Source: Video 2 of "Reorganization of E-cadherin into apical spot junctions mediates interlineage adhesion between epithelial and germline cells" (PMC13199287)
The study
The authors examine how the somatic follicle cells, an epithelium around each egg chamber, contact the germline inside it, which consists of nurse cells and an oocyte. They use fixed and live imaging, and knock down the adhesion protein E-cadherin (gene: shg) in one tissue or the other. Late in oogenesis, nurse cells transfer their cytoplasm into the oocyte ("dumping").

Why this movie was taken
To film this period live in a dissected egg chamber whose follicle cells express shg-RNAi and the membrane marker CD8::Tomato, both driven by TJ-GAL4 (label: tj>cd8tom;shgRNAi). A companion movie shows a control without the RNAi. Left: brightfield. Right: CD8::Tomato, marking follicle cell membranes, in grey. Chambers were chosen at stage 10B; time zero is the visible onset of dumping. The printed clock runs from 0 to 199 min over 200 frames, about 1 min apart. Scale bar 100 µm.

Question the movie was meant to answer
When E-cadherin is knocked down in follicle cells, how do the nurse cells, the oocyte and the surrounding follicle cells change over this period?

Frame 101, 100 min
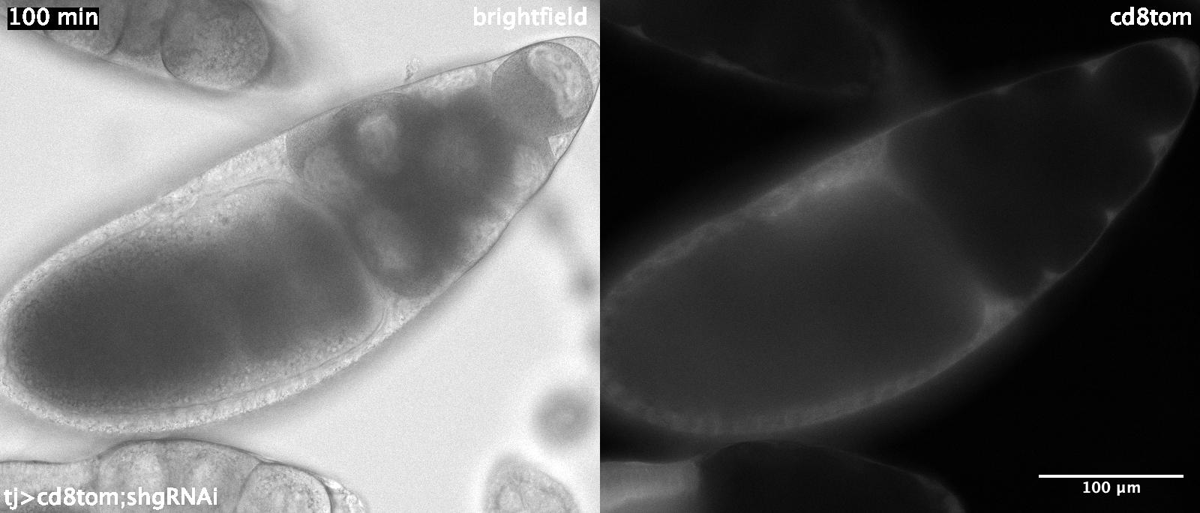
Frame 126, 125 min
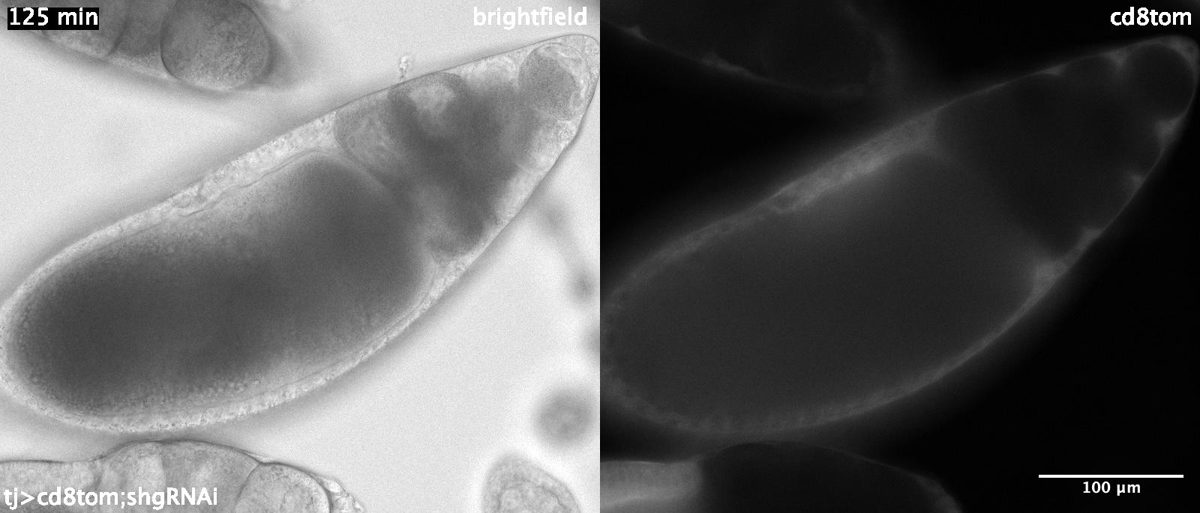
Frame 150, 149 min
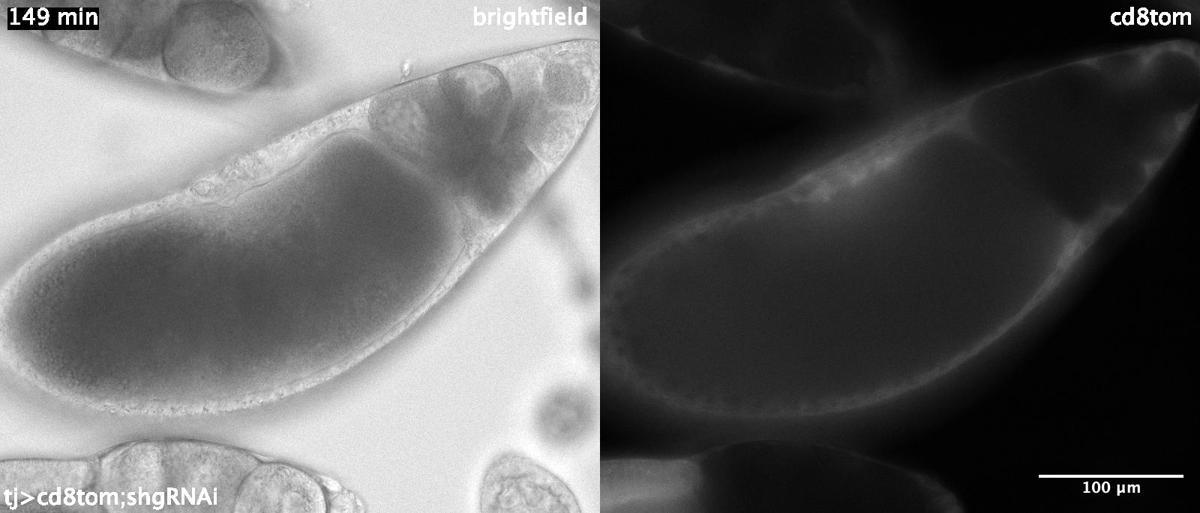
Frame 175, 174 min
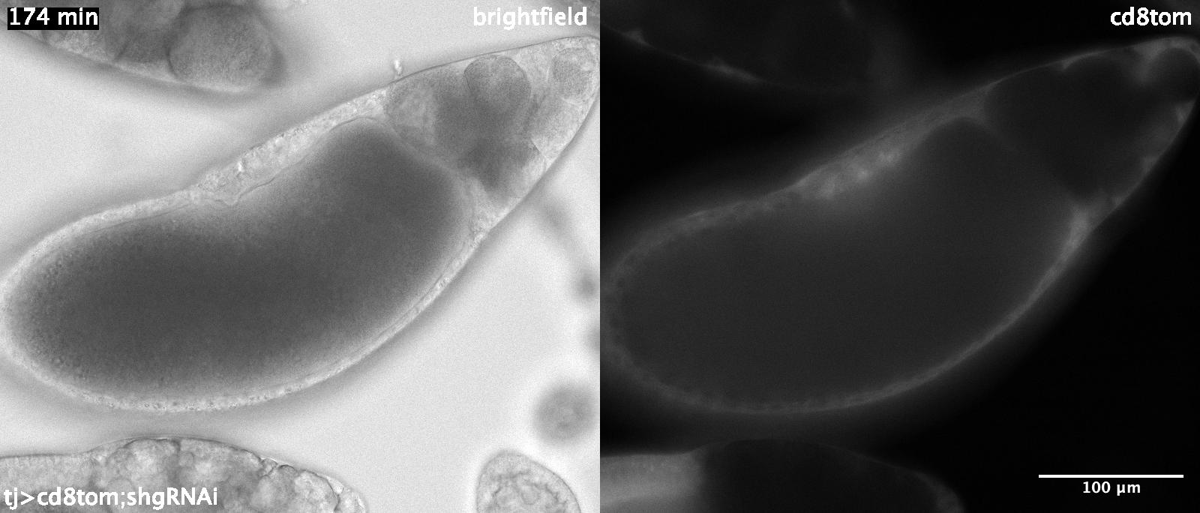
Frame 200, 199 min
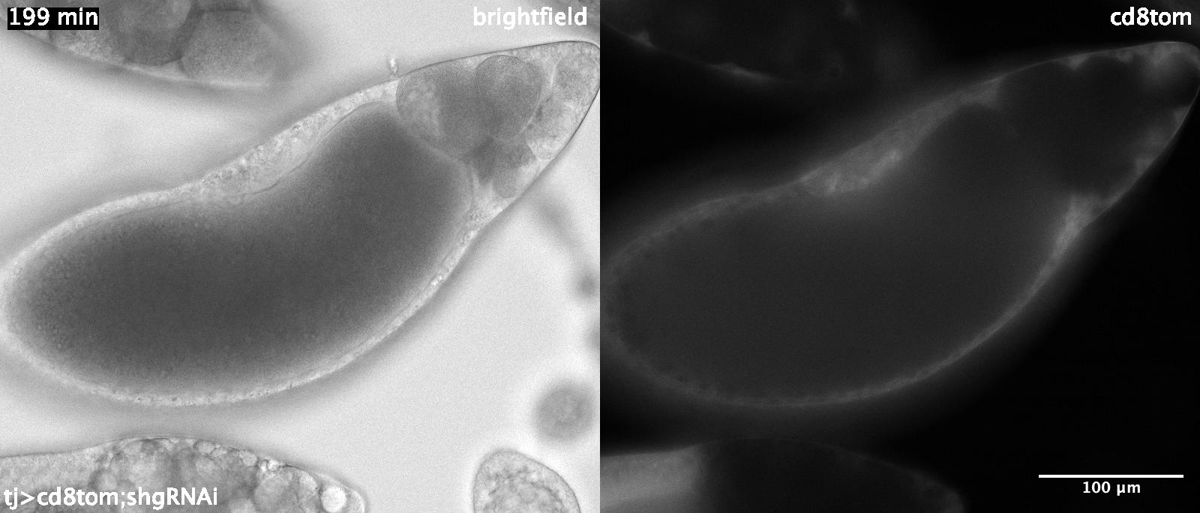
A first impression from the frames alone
Nurse cells lose about two thirds of their outline area without follicle membrane appearing between the central cells. Frames: CD8::Tomato follows the outside of the cluster while the nurse cells shrink, but no marked line appears between the central cells through 199 min. From the notes: the companion control has such lines at a similar degree of emptying. Inference: stretched cells need E-cadherin to move between nurse cells, and much of dumping can proceed without that envelopment. This is probably the study's main result. The partial uncoupling is still worth attention, because it asks whether envelopment is needed only to finish emptying and to clear the cells.

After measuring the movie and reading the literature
Nurse cells shrink without being wrapped by neighbours
In the one filmed fly egg chamber whose covering cells lack an adhesion protein, the nurse cells emptied most of their contents into the egg without covering cells visibly growing in between the central ones, as the paper itself reports.

What could not be tested comes first. The movie shows one knockdown chamber, in widefield and one displayed plane. E-cadherin was not stained in it, ring canals cannot be scored, and there is no second knockdown movie. The line detector finds sharp lines but misses strongly blurred ones: a 10% line with sigma 8 px is found along only 1-4% of its length.

Within those limits the observation holds, in 1 of 1 knockdown chamber. During dumping, nurse cells empty into the oocyte while stretched follicle cells normally grow between and wrap them. Here the nurse cell outline falls to 29% of its starting area and the nurse cell share of the germline from about 0.55 to 0.15, yet no sharp follicle line appears between the central cells. In 1 of 1 control chamber such lines appear once about half the area is gone. At about 35% remaining area, 12% of interior pixels are line-like in the control and none in the knockdown; at about 30%, 23% against 0.4%. At about 50% the contrast is weak (3.0% against 0.8%). Changing the distance from the outline does not change the order. A coarser filter gives 5-10% in the knockdown with no trend, like the control before wrapping, while the control rises to 49%. Sharp synthetic lines 10% above background are found along at least 93% of their length. Brightfield shows central cells still pressed together.

One correction: marked wedges do deepen between the cells at the anterior tip from about frame 130. The failure is partial.

The cause is not tested by the movie. The paper supplies the evidence and reports the result as its own. E-cadherin is lost in this genotype (Fig 2A). Coverage rises as nurse cells shrink in 30 control chambers and stays flat in 37 knockdown chambers (Figs 3E, 3J). The movie legend says follicle cells fail to envelop nurse cells.

The uncoupling is published too. The authors say dumping starts normally and stalls near a third of the germline because ring canals are blocked in ~90% of chambers, while unblocked chambers dump in a coordinated way without envelopment. That goes against the idea that envelopment is needed to finish emptying. The stall is likely due to failed centripetal migration, which shg loss impairs. This chamber ends below the average plateau.

Earlier work describes the wild-type invasion and the dumpless chambers left by ablating stretched cells. The finding is sound and already in print; the tip ingrowth, one unmeasured detail with an ordinary explanation, is all that remains.

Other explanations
1. Lines are present but out of focus or too dim: about 10%. For: synthetic lines with sigma 8 px or more, or 5% contrast, are mostly missed. Against: no trend at coarse scale in RNAi while the control rises there too; central cell edges are sharp in brightfield.
2. Only delayed: about 7%. For: tip wedges still grow at the end. Against: control lines start at about 48% area, RNAi has none at 29% after 199 min.
3. Failure follows from blocked ring canals and uneven nurse cell sizes: about 20% as a contributor; not testable here. For: ~90% of RNAi chambers are blocked. Against: the authors say unblocked ones also fail to envelop.
4. Bleaching or display scaling: under 3%. Mean fluorescence 35.9 to about 28, then a slight rise; surface membrane stays visible.

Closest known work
Nearest: PMC13199287 (source, opened): same result and same partial uncoupling, with this movie. Nothing substantive is left as new.
PMC8228772 (opened by passages): wild-type stretch cells invade between nurse cells during dumping and surround them by stage 12; ablating them gives dumpless chambers. Differs: loss of cells, not of adhesion.
PMC6613820 (opened by passages): stretch cells surround nurse cells by stage 12 and are required for cytoplasm transfer; no E-cadherin test in those passages.
PMC10112906 (opened by passages): shg loss impairs centripetal migration, a possible cause of incomplete dumping; nurse cell envelopment not treated in the passages read.

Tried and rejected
On-line/off-line intensity ratio in the control: 0.88, 0.97, 1.18 despite visible lines, so it fails as a contrast measure; uneven background. Local-contrast pictures of RNAi frames 93-197: no hidden central lines found. First positive control used only sharp lines; repeated with blurred lines, which showed the detector's limit. Changed erosion and ridge scale: order of genotypes unchanged. The contrast at ~50% area is weak (0.008 vs 0.030 fine; 0.097 vs 0.132 coarse), so the claim rests on 35% and 30%.

